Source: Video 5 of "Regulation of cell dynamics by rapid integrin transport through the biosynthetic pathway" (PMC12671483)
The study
The authors use the RUSH (retention using selective hooks) system in cultured human U2OS cells to hold a tagged protein in the endoplasmic reticulum (ER) and release it on demand. They use it to follow newly made integrin α5, a subunit of the fibronectin receptor α5β1, and to test how the surface under the cell affects it.

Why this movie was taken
It compares the integrin with a control cargo, the GPI-anchored protein CD59, released together in the same cells. Green is RUSH-α5 (EGFP-tagged integrin α5); magenta is RUSH-CD59 (mCherry-tagged); overlap looks white. Both are held by a streptavidin-KDEL hook in the ER until biotin is added, just after the 0 min frame. Left panel: cells on fibronectin; right panel: a cell on collagen (both coated at 10 µg/ml). Spinning-disk confocal, one frame per 30 s, clock from 0.0 to 39.5 min. Scale bar 20 µm.

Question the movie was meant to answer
After release, where is each cargo found over time, and does this depend on the cargo or on the coating?

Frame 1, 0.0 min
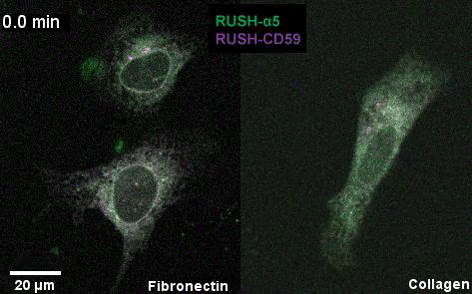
These U2OS cells hold two newly made surface proteins in the ER, where the streptavidin-KDEL hook grips both. Biotin will compete them off the hook as one synchronized wave. Normally, integrin α5 pairs with β1 in the ER, and the dimer leaves in COPII vesicles, crosses the Golgi, where its glycans mature, and reaches the plasma membrane to bind fibronectin. CD59, anchored by a GPI lipid, also passes through the Golgi but does not bind matrix, so it reports general secretion. Collagen is bound mainly by other integrins, so comparing coatings asks whether α5's ligand under the cell influences where α5 appears.

Before biotin, both cargoes are still largely in the ER. In the fibronectin cells they overlap in the nuclear envelope, which is continuous with the ER, and in a network thinning into the protrusions. The elongated collagen cell has a similar, hazier distribution, densest beside its nucleus. No cell shows a distinct Golgi ribbon or an outlined plasma membrane containing α5. The upper fibronectin cell has a few CD59-rich spots beside its nucleus, with fainter ones in the collagen cell; these are probably slight leakage past the hook or mCherry persisting in lysosomes.

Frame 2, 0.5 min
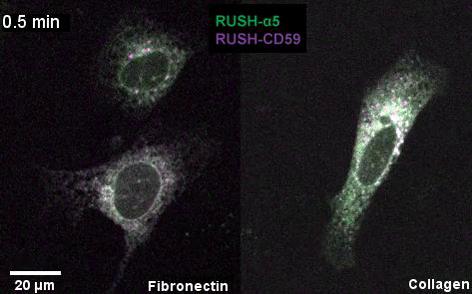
Biotin has now been added, and the first cargo is already gathering at the Golgi of the lower fibronectin cell, although most of both cargoes is still in the ER. A compact patch carrying α5 and CD59 appears beside its nucleus where none stood at 0 min, while α5 in the nearby ER is unchanged and the nuclear envelope stays equally crisp, so this is probably early Golgi loading, not refocusing. Biotin displaces the hook fast; in other RUSH experiments cargo reaches the Golgi within 10 min (PMC6605799). In the upper cell, the nuclear envelope is less even and small puncta stand out around it, possibly cargo gathering at ER exit sites.

The collagen cell now shows a crisp nuclear envelope and dense patches of both cargoes beside the nucleus. Signal rises steeply across the cell at once, so much of this is probably refocusing and should not be read as faster export on collagen. The patches could be dense ER or the first cargo in pre-Golgi membranes. The CD59-rich spots in the upper fibronectin cell persist, as expected for a pool predating release. Neither cargo yet outlines the cell surface.

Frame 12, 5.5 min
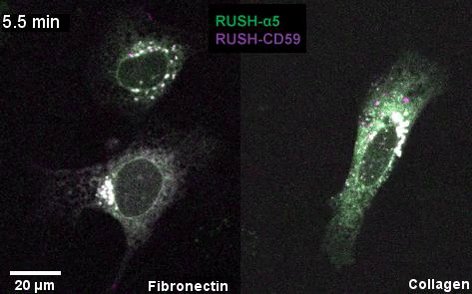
Both cargoes are leaving the ER and concentrating in Golgi membranes, together and on both coatings. In the lower fibronectin cell, the small patch seen at 0.5 min brightens steadily into a compact cluster beside the nucleus, with the fastest gain in the first 2 min. The surrounding ER barely dims, with α5 about level and CD59 slightly lower, so only a modest part of a large ER store has moved. The collagen cell loads a dense band along one side of its nucleus, where patches lay at 0.5 min, so those patches were probably early Golgi or pre-Golgi cargo. The upper fibronectin cell instead fills separate puncta around its nucleus. Their steady brightening argues against a mere focus change; they may be ER-Golgi intermediates or a scattered Golgi.

Nuclear envelopes remain visible, and the collagen cell's remaining ER becomes richer in α5 because CD59 falls there while α5 holds. CD59 may be clearing faster, or α5 may be waiting for β1, though differential bleaching could contribute. CD59-rich spots there stay separate from the wave, supporting an older pool. Neither cargo clearly outlines the surface yet.

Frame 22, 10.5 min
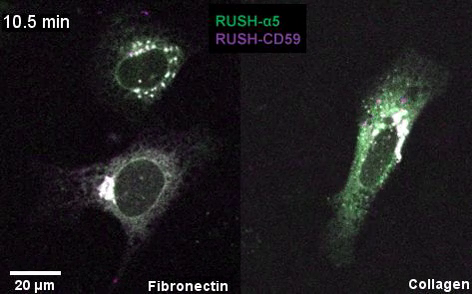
Both cargoes are still moving from the ER into the Golgi, which is consolidating as a shared station for α5 and CD59. In the lower fibronectin cell, the granular cluster merges into a dense mass beside the nucleus, while its ER loses only a few per cent of its signal, so supply far outlasts the first wave. In the collagen cell, the beaded band becomes a more continuous ribbon and its bright membranes extend around one nuclear pole. Incoming pre-Golgi carriers are probably joining Golgi stacks as more cargo fills them.

The upper fibronectin cell's puncta keep brightening around the nucleus until about 9 min without gathering into a ribbon. This favours a scattered Golgi over intermediates on their way to a central one, though long-lived intermediates remain possible.

Nuclear envelopes still hold cargo, and the collagen cell's cytoplasm is increasingly α5-rich as CD59 leaves it, so ER exit is incomplete. From about 9 min a CD59-rich spot with little α5 stands out in the lower cell's thin tail, perhaps an older vesicle or a membrane swelling. Neither cargo clearly marks the surface elsewhere, so the coating has not visibly changed the route so far.

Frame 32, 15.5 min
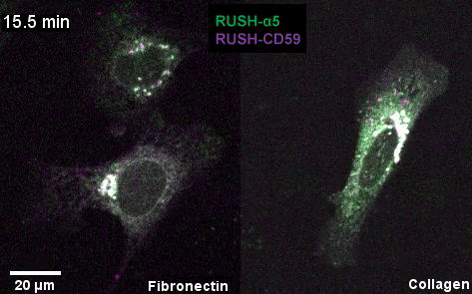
The first cargo is probably reaching the surface. In the collagen cell, from about 13-14 min, the broad end fills with an even haze reaching a sharper edge, with CD59 rising more than α5. This could be early plasma membrane delivery. Its Golgi ribbon is at its fullest, so supply and export are still near balance.

On fibronectin, both cargoes rise gently in the lower cell's far protrusion through the interval, and one or two α5-rich specks stand out there by 15.5 min, too few for an adhesion pattern. The ER and Golgi of both fibronectin cells hold steady until 13 min. At 13.5 min nuclear detail, ER and Golgi then lose signal together in one frame, α5 most of all, and much α5 signal returns over the next minute. That is a focus jump, probably toward the base, with a brief dip in α5 signal, so the dimmer ER, the gaps in the lower Golgi and the fainter upper puncta do not by themselves show emptying. The upper puncta then stay level and still form no ribbon, which further supports a scattered Golgi. The CD59-rich spot in the tail keeps brightening. No difference between coatings is established.

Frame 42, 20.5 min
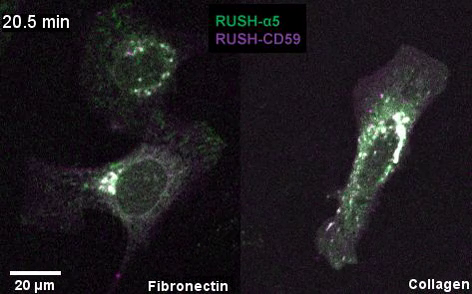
The two cargoes are beginning to separate in space on fibronectin, while on collagen both spread smoothly at the cell ends. In the fibronectin cells, α5 builds up as short specks, first and most at the far end of the lower cell's protrusion, then in the upper cell's outer margin, with little matching CD59. Specks in the protrusion keep their places for minutes, which favours early adhesions where α5β1 binds fibronectin over passing carriers, though there is no adhesion marker. The lower cell's Golgi loosens, gains α5-rich spots at its rim and loses CD59 more than α5, so CD59 is probably leaving sooner.

In the collagen cell, ER haze gives way to discrete puncta and the Golgi ribbon shrinks slightly from its fullest, so export is overtaking supply. Both ends become sharply bounded sheets, strengthening the case for plasma membrane delivery. At the narrow end α5 and CD59 each roughly double or more, in step. In a side lobe of the broad end CD59 appears some minutes before α5. Streaks near the narrow end contain both cargoes, so they are more likely carriers or membrane folds than α5-specific adhesions.

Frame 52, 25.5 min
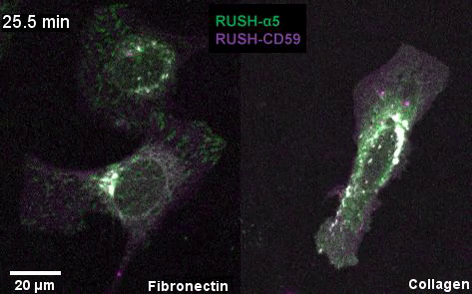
On fibronectin, α5 is increasingly held at specific sites at the cell base while CD59 spreads without matching it. In the lower cell's far protrusion and the upper cell's outer margin, the specks become denser, short α5 streaks, many in the protrusion similarly oriented. Most keep their positions over minutes, favouring adhesions over passing carriers, probably through α5β1 binding fibronectin. The lower cell's opposite lamella gains α5 speckle over a faint CD59 sheet. In other cells, membrane cargoes are delivered at hotspots near focal adhesions but spread by diffusion unless trapped (PMC6605799), so delivery and capture could both act here; this movie cannot separate them.

On collagen, α5 also reaches the cell surface, but as a smooth layer. At the narrow end it rises by almost half, in step with CD59, and is slightly enriched along parts of the rim, without stable streaks. Streaks containing both cargoes appear, shift and vanish within a minute or so there, so they are more likely tubular post-Golgi carriers than membrane folds. In the broad end α5 barely changes. Fine protrusions emerge along the flanks. The Golgi ribbon is shrinking but still bright, so export continues.

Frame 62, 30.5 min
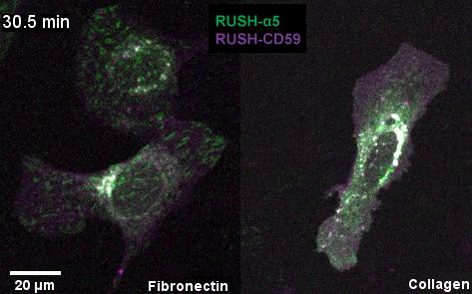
On fibronectin, newly made α5 is spreading to more matrix-contact sites, now well inside the cell margins, while CD59 remains mostly a diffuse sheet. In the upper cell, α5 specks become denser across much of the base as the shared Golgi puncta dim slowly, suggesting continued transfer to the surface. In the lower cell, the protrusion's similarly oriented streaks persist and strengthen, and the opposite lamella gains short α5 streaks. Streaks also cross the nuclear region, probably adhesions beneath it; in other U2OS cells, α5β1 fibrillar adhesions lie centrally (PMC9462884). They rise in α5 but hardly in CD59, with no new focus jump, so they report arriving α5. The CD59-rich spot in the lower cell's tail keeps brightening as it moves toward the cell body.

On collagen, the streaks with both cargoes near the narrow end keep changing and are still present at 30.5 min, supporting ongoing transport rather than adhesion. α5 and CD59 continue to fill that end together, with α5 enriched along the rim and one corner but not in streaks. The broad sheet and flank protrusions gain more CD59 than α5. The Golgi stays bright, with an α5-rich tail beside the nucleus, perhaps reflecting slower α5 transit. Lingering cargo alone therefore cannot rule out later α5 adhesions here.

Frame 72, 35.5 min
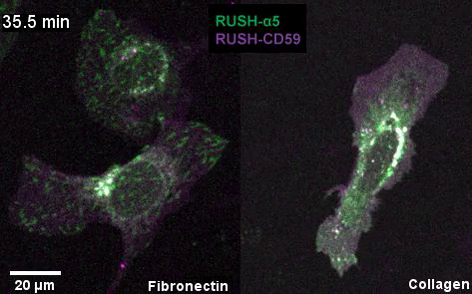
On fibronectin, the base of the cells keeps accumulating α5 while their Golgi still holds it. In the upper cell, the shared Golgi puncta dim slightly further while α5 specks persist across the base, leaving the older CD59-rich spots more obvious. The lower cell's protrusion holds well-separated, similarly oriented α5 streaks throughout, and more specks build up toward the rim of the opposite lamella as it extends by about 3 µm. This stability supports capture at adhesions, probably by fibronectin binding; CD59 stays mostly diffuse, apart from the bright spot travelling along the tail. The Golgi cluster resolves into discrete, often α5-rich blobs and hardly loses α5, so export there is incomplete.

On collagen, the Golgi ribbon thins, most clearly in CD59, suggesting that export is drawing down the store. Shared carriers still appear at the narrow end, and a few reach far out in the broad sheet, which gains CD59 while its α5 hardly changes. At the narrow end the fill of both cargoes levels off. α5-rich spots come and go at its tip on top of a longer-lasting α5-rich corner, perhaps a ruffle, a folded edge or weak adhesion, but not the separate streaks seen on fibronectin.

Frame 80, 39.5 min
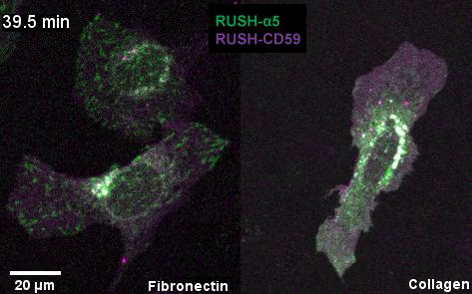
By the end, newly made α5 is held at the base of the fibronectin cells, while CD59 is spread over the surface except for a bright spot in the lower cell's tail. The lower cell's protrusion keeps its similarly oriented α5 streaks, and its opposite lamella holds dense specks toward the rim. The upper cell's Golgi puncta are only a little fainter and α5 specks persist across its base, consistent with adhesions retaining α5β1 through fibronectin.

On collagen, individual α5-rich spots at the narrow tip disperse within minutes and were probably carriers, but the α5-rich corner beneath them remains. Streaks with both cargoes have become sparse there. α5 coats the narrow end about as strongly as CD59, smoothly and without streaks, whereas CD59 dominates the broad sheet. A thin flank sheet beside the nucleus spreads outward carrying both. The Golgi ribbon is beaded and drains only slowly now, and its α5-rich tail persists.

Both cargoes thus share a route through the Golgi and both reach the surface on each coating, but α5's final pattern appears to depend on coating: streaks on fibronectin, a smooth layer on collagen. With one collagen cell still exporting, later α5 adhesions cannot be excluded, nor can direct delivery be distinguished from surface capture.

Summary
Biotin frees integrin α5 and CD59 from a shared ER hook, so both enter the secretory pathway as one wave. At 0 min both fill the nuclear envelope and ER network. A first Golgi patch appears in one fibronectin cell by 0.5 min, and by 5.5 min both cargoes concentrate together in juxtanuclear Golgi membranes or, in the other, in scattered perinuclear puncta. The Golgi consolidates until about 10.5 min. Between 13 and 20 min the cell edges gain cargo as export gets under way; a focus jump on fibronectin at 13.5 min explains much of the apparent ER and Golgi loss then.

On fibronectin the cargoes then separate. The first α5 specks appear in a far protrusion at about 15.5-18 min, and become short streaks across the base by 30.5-39.5 min, probably adhesions where α5β1 binds fibronectin. CD59 is mostly a diffuse sheet, apart from a bright spot in one cell's tail from about 9 min. On collagen both cargoes also reach the surface. At the narrow end α5 and CD59 rise together about fourfold or more between 15.5 and 30.5 min as a smooth layer, with α5 enriched along parts of the rim, while the broad sheet gains mainly CD59. Streaks with both cargoes change within a minute or so and were probably carriers. The collagen Golgi drains from about 15.5 min but still holds cargo at the end, as does the Golgi on fibronectin.

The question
Partly. Location depends on cargo: both share the ER and Golgi (0.0 and 5.5 min), then on fibronectin α5 gathers in specks and streaks at the cell base while CD59 spreads diffusely (20.5, 30.5 and 39.5 min). It also appears to depend on coating. The difference is in α5's pattern, not in whether it arrives: the collagen cell coats its narrow end with α5 but builds no comparable streaks. The authors' companion recording of a cell on collagen lines that also carry anti-GFP likewise shows α5 gathering at the cell ends.

The cargo difference on fibronectin is clear; the coating effect is suggestive. It rests on two main cells against one, the collagen Golgi remains loaded, and focal planes may differ. Without an adhesion marker or a surface-specific label, the movie cannot prove that the streaks are adhesions or separate direct delivery from capture after diffusion. In other cells, membrane cargoes leave at hotspots near focal adhesions, yet look evenly spread unless trapped (PMC6605799), so α5 and CD59 could arrive at the same sites and differ only in retention.

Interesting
1. In the lower fibronectin cell, α5 specks appear first in the protrusion across the nucleus from the Golgi (15.5-18 min), and several minutes later in the Golgi-side lamella (20.5-25.5 min). Carriers may be directed there, or adhesions there may capture better. A companion TIRF recording of another fibronectin cell also shows one edge leading. Low to moderate confidence. Test: TIRF of fusion events with a pH-sensitive α5 and paxillin, with and without microtubules.

2. α5 appears to linger relative to CD59: the collagen ER becomes α5-rich by 5.5 min, the lower fibronectin Golgi loses about 30% of its CD59 by the end but little α5, and α5-rich Golgi regions persist on both coatings. β1 pairing, glycan processing or Golgi sorting could delay it. Low to moderate confidence, since near-saturated α5 signal, bleaching or tags could mimic this. Test: swap tags, raise β1 levels, add cis- and trans-Golgi markers.

3. On collagen, α5 matches CD59 at the narrow end but not in the broad sheet. Carriers may favour that end, α5 may be held there, or cell thickness may differ. Low confidence, one cell. Test: photobleach surface α5 at each end, and use a pH-sensitive α5.

4. The upper fibronectin cell never forms a ribbon, yet its base fills with α5. A compact Golgi may be unnecessary for this pattern. Moderate confidence in the pattern, low in its identity as Golgi. Test: a Golgi marker, then disperse the Golgi by GM130 or golgin depletion.

